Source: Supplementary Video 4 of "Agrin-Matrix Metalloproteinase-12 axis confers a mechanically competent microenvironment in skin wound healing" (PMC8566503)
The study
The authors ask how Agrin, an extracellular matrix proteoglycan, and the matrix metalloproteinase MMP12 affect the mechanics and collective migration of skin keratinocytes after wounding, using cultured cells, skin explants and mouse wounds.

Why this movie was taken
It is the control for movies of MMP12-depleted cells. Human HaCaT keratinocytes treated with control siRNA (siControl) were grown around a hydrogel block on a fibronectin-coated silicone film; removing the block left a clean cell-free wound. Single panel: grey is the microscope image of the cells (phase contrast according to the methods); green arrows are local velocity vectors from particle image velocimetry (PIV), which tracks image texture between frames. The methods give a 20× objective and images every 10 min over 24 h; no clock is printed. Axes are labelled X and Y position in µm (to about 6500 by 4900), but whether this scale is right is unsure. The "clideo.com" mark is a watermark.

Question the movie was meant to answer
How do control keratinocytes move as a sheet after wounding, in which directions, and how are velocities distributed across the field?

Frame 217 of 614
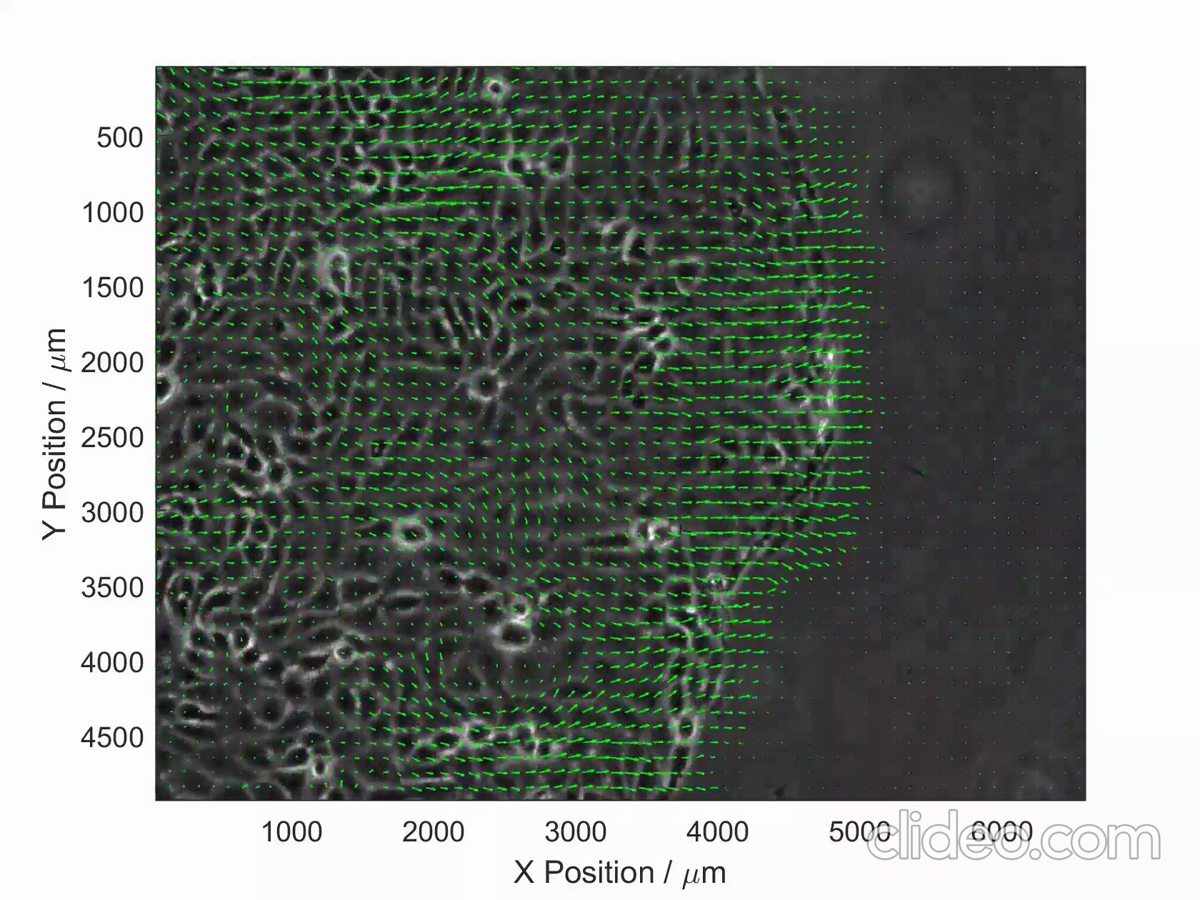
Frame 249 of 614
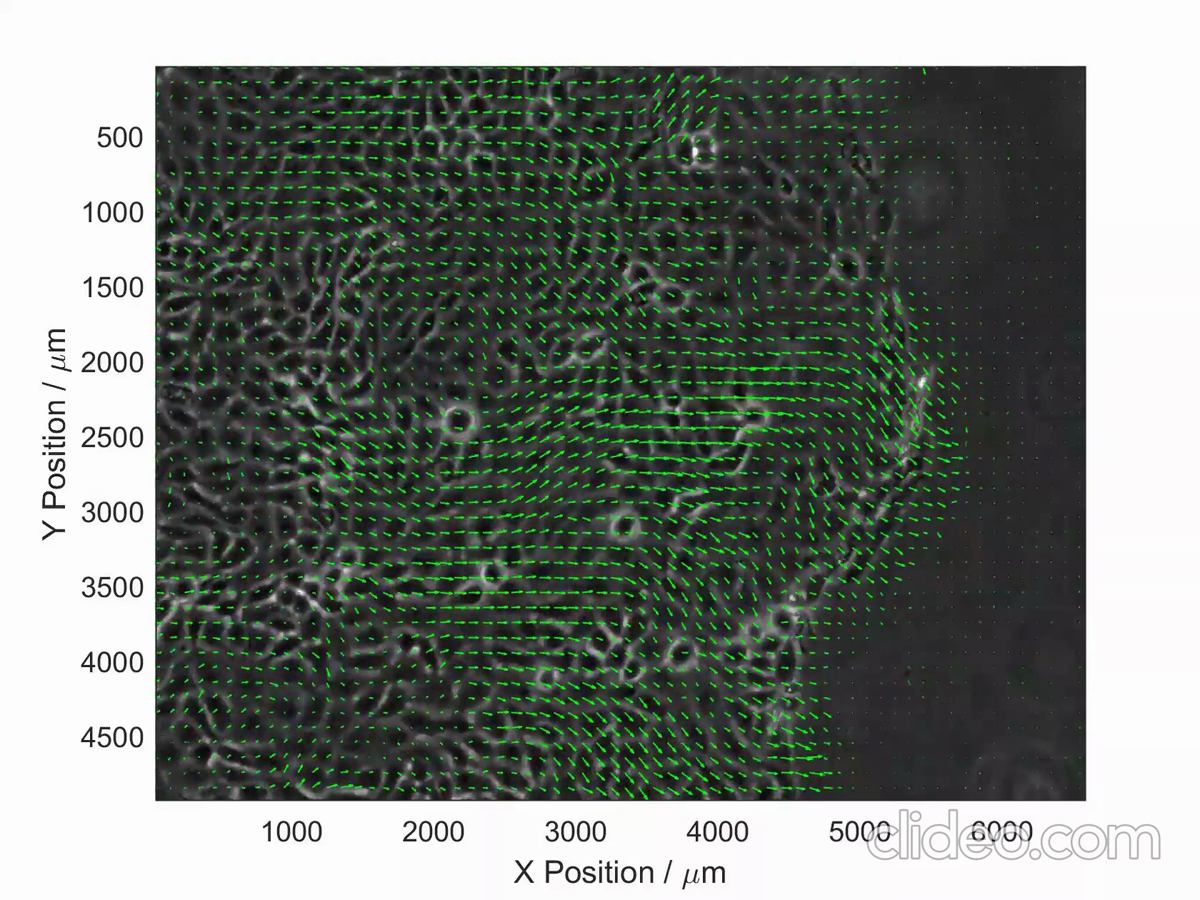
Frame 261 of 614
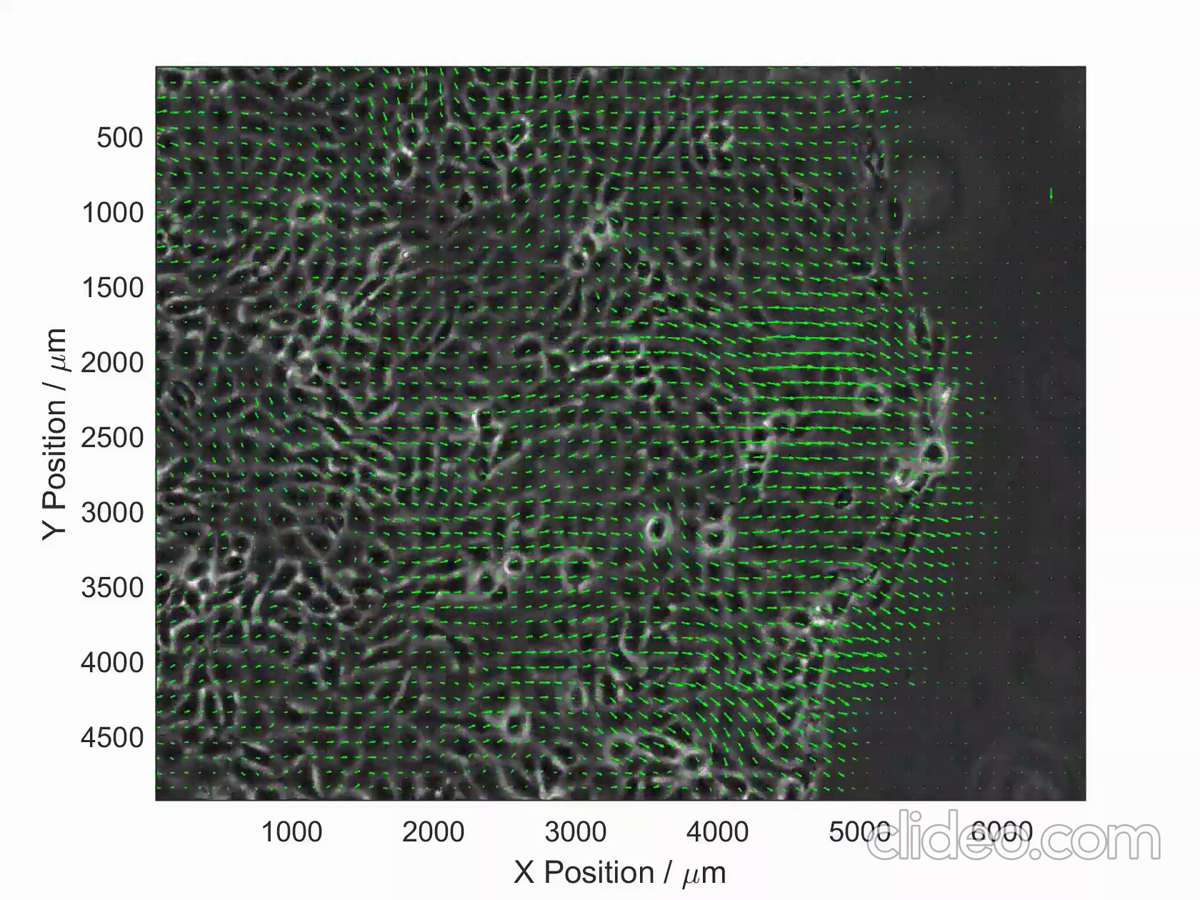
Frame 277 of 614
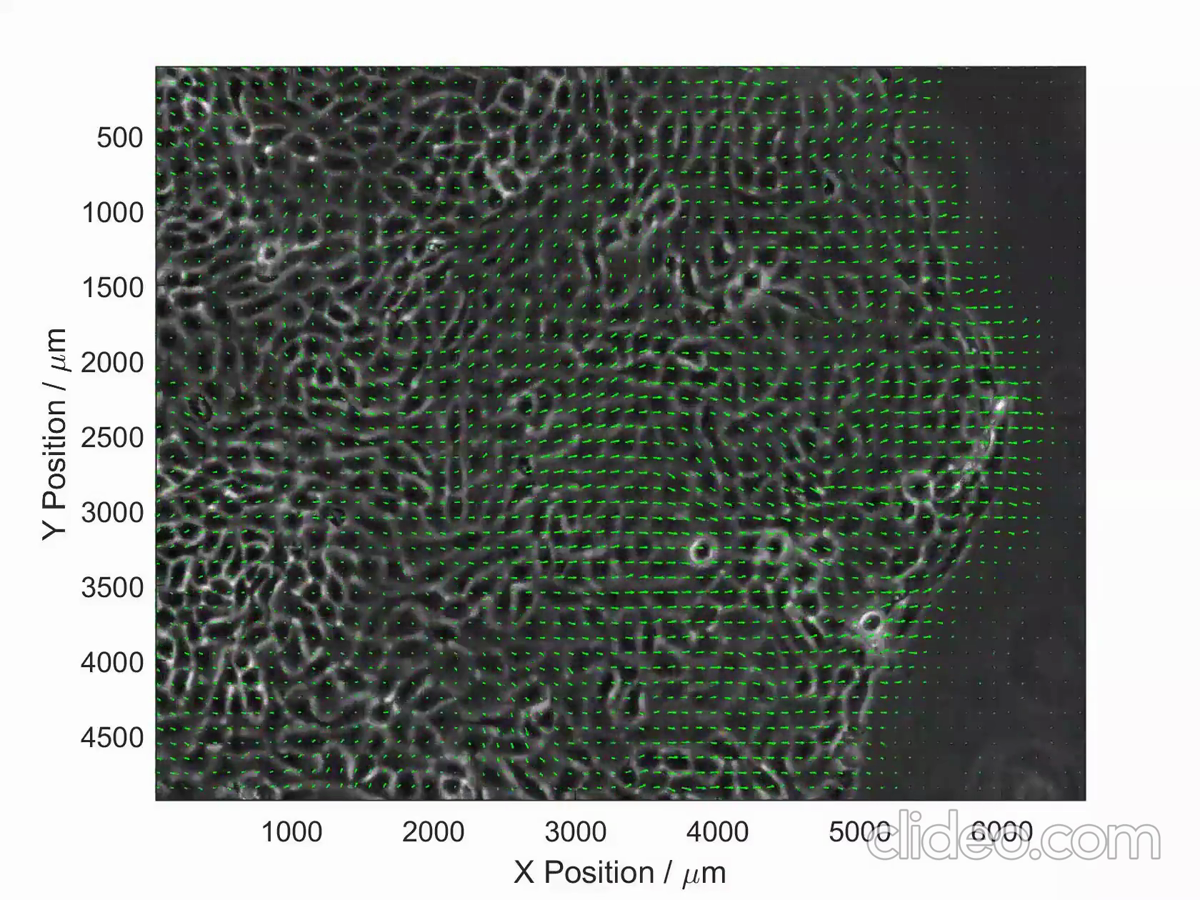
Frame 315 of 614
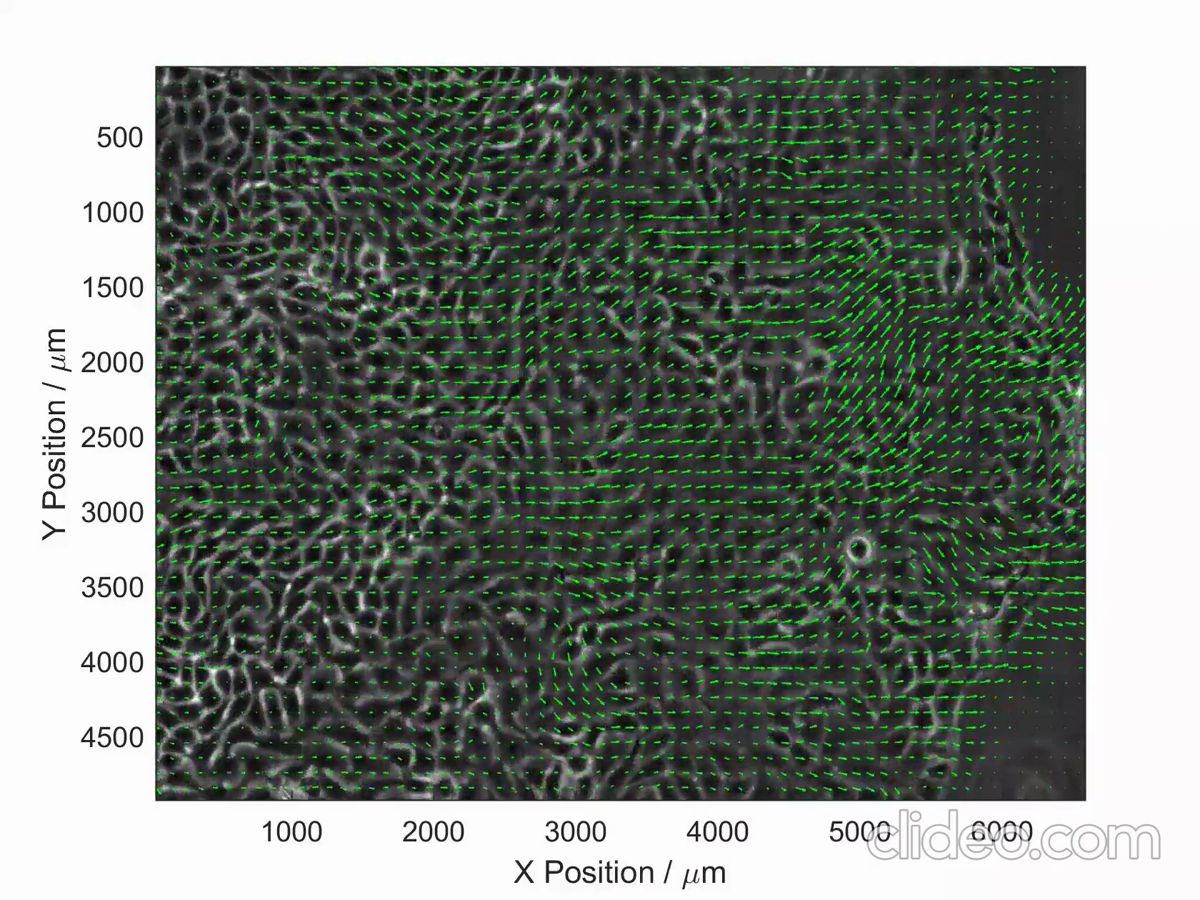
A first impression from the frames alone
Fast-flow zone passes forward from followers to the leading edge, faster than the cells travel. Seen: long gap-directed vectors first lie deep behind the middle front (245-249), then just behind the bulge (261-263), then at the rim (277-280), while recognisable round cells shift only about one to two cell widths. The rim had just slowed before the zone arrived. Known: in another cultured epithelium velocity waves run back from the front (PMC5990758), and simple towing by leaders predicts that order. Inference: followers may trigger movement ahead of them through crowding, contact guidance or a signalling wave, so the edge would sometimes answer to the interior. Caveats: it is one clear event, arrow length is not comparable between images, and followers speed up again late.

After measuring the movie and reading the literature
Cells behind the wound edge sped up first
In one burst, in one film of skin cells closing a gap, cells several rows behind the edge sped up before the cells ahead of them in 9 of 13 strips, but the followers stayed fast, so it was a fast region growing forward and not a clean pulse, and whether followers drove the edge is untested.

The tests that would settle cause were not run: no surrogate null, no synthetic PIV check, no burst-by-burst count and no siMMP12 comparison. What follows rests on one event in one movie.

Arrow lengths cannot be compared between images, so I masked the arrows and recomputed velocity at one fixed scale. After a rim burst near frame 222 the edge slowed from about 9-10 to 3-5 px per source image. Cells behind then sped up before those ahead: onset at x=640 followed x=520 by at least 8 movie frames in 9 of 13 rows. In rows 350-470 onset covered about 200 px, some 8 cell widths, in about 7.5 source images, roughly 25 px per image against 7 for the fastest cells. Material points agree: 247-249 behind, 259-261 ahead. Onset therefore reached new cells and was not simply carried.

Several measurements speak against a travelling wave. Followers stayed fast, and some peaked at 275-277, after cells ahead of them; the deepest point tracked rose later, not first. Rows 290 and 530-590 rose almost together. In rows 340-520 the edge had partly recovered by 247-253, before most local cells behind it. Onset looks like two patches switching on in turn, and some order may be sideways spread. The first reader's "zone passes forward" is better put as a fast region growing forward. The marker cell moved three to four widths, not one to two.

Across frames 75-300 fluctuations lean forward relative to the edge in 9/11 bands (0.258 vs 0.151), yet pooled correlation is strongest at zero lag at every distance, the upper band leans backward, and shorter windows are weak. Video 1 leans forward in 8/11 bands, not clearly beyond error, and reverses late.

The source passages and panels I read give mean velocity and swirls only. The nearest paper opened is PMC6110746: follower forces precede leader emergence. PMC5990758 and PMC4109844 describe backward waves. What remains as new is small: back-to-front onset of speed at a stalled edge, seen once.

The onset order is probably real. That followers restart the edge is untested; chance alignment of patches or a rim that sticks and releases fits at least as well. Fixed-scale kymographs of raw replicate movies, with traction and ERK read-outs, would decide.

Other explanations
Not mutually exclusive.
1) Independent patches that happened to line up: for, step-like onset, one event, synchronous rows; against, lean in 9/11 bands. About 0.45.
2) Rim stalls and releases for its own reasons: for, rim burst, stall, and edge recovery beginning by 247-253 in rows 340-520; against, follower onset at 237-249 is as early or earlier. About 0.35.
3) Sideways spread from the upper bulge, already fast by 251-255, down the front (maps): about 0.3 as a contribution.
4) Plain carriage with the cells: against, different material points switch on at different times. About 0.05.
5) Arrow autoscaling: against, seen at fixed scale. About 0.03.
6) Leader-led front-to-back towing: wrong onset order in 9 of 13 rows, though not excluded at other times: rows 90-200 (0.012 forward vs 0.089 backward) and late frames lean backward. About 0.1.

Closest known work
Nearest: PMC6110746 (opened, passages). Same: in MDCK, follower activity (traction and stress, 2-6 layers back) precedes leader emergence. Differs: force before leaders form, not speed in an already moving sheet. What is left as new: a back-to-front order of speed onset at a stalled edge, in one event.
PMC5990758 (opened, passages): velocity waves run backward from the front; opposite direction, proliferation blocked.
PMC4109844 (opened, passages): clusters form away from the edge and disintegrate near it, but the waves run backward.
PMC7235313 and PMC12377714 (search results only): edge-to-bulk or front-to-rear propagation.
Recalled, not opened: waves crossing expanding two-edged strips, which would then run toward the opposite edge.

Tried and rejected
Arrow-scale artefact: rejected by fixed-scale PIV. Plain carriage: rejected for this event. Stage drift: bare area about 0 displacement; a whole-field slow stripe near frame 185 lies outside the event. Rejected as descriptions of the event: a smooth wave of one speed, and a pulse that leaves followers slow again at once. Wrong-row crop and a run with no output redone. Edge-frame leans in shorter windows of this movie are weak: 6/11, 7/11 and 7/11 bands.

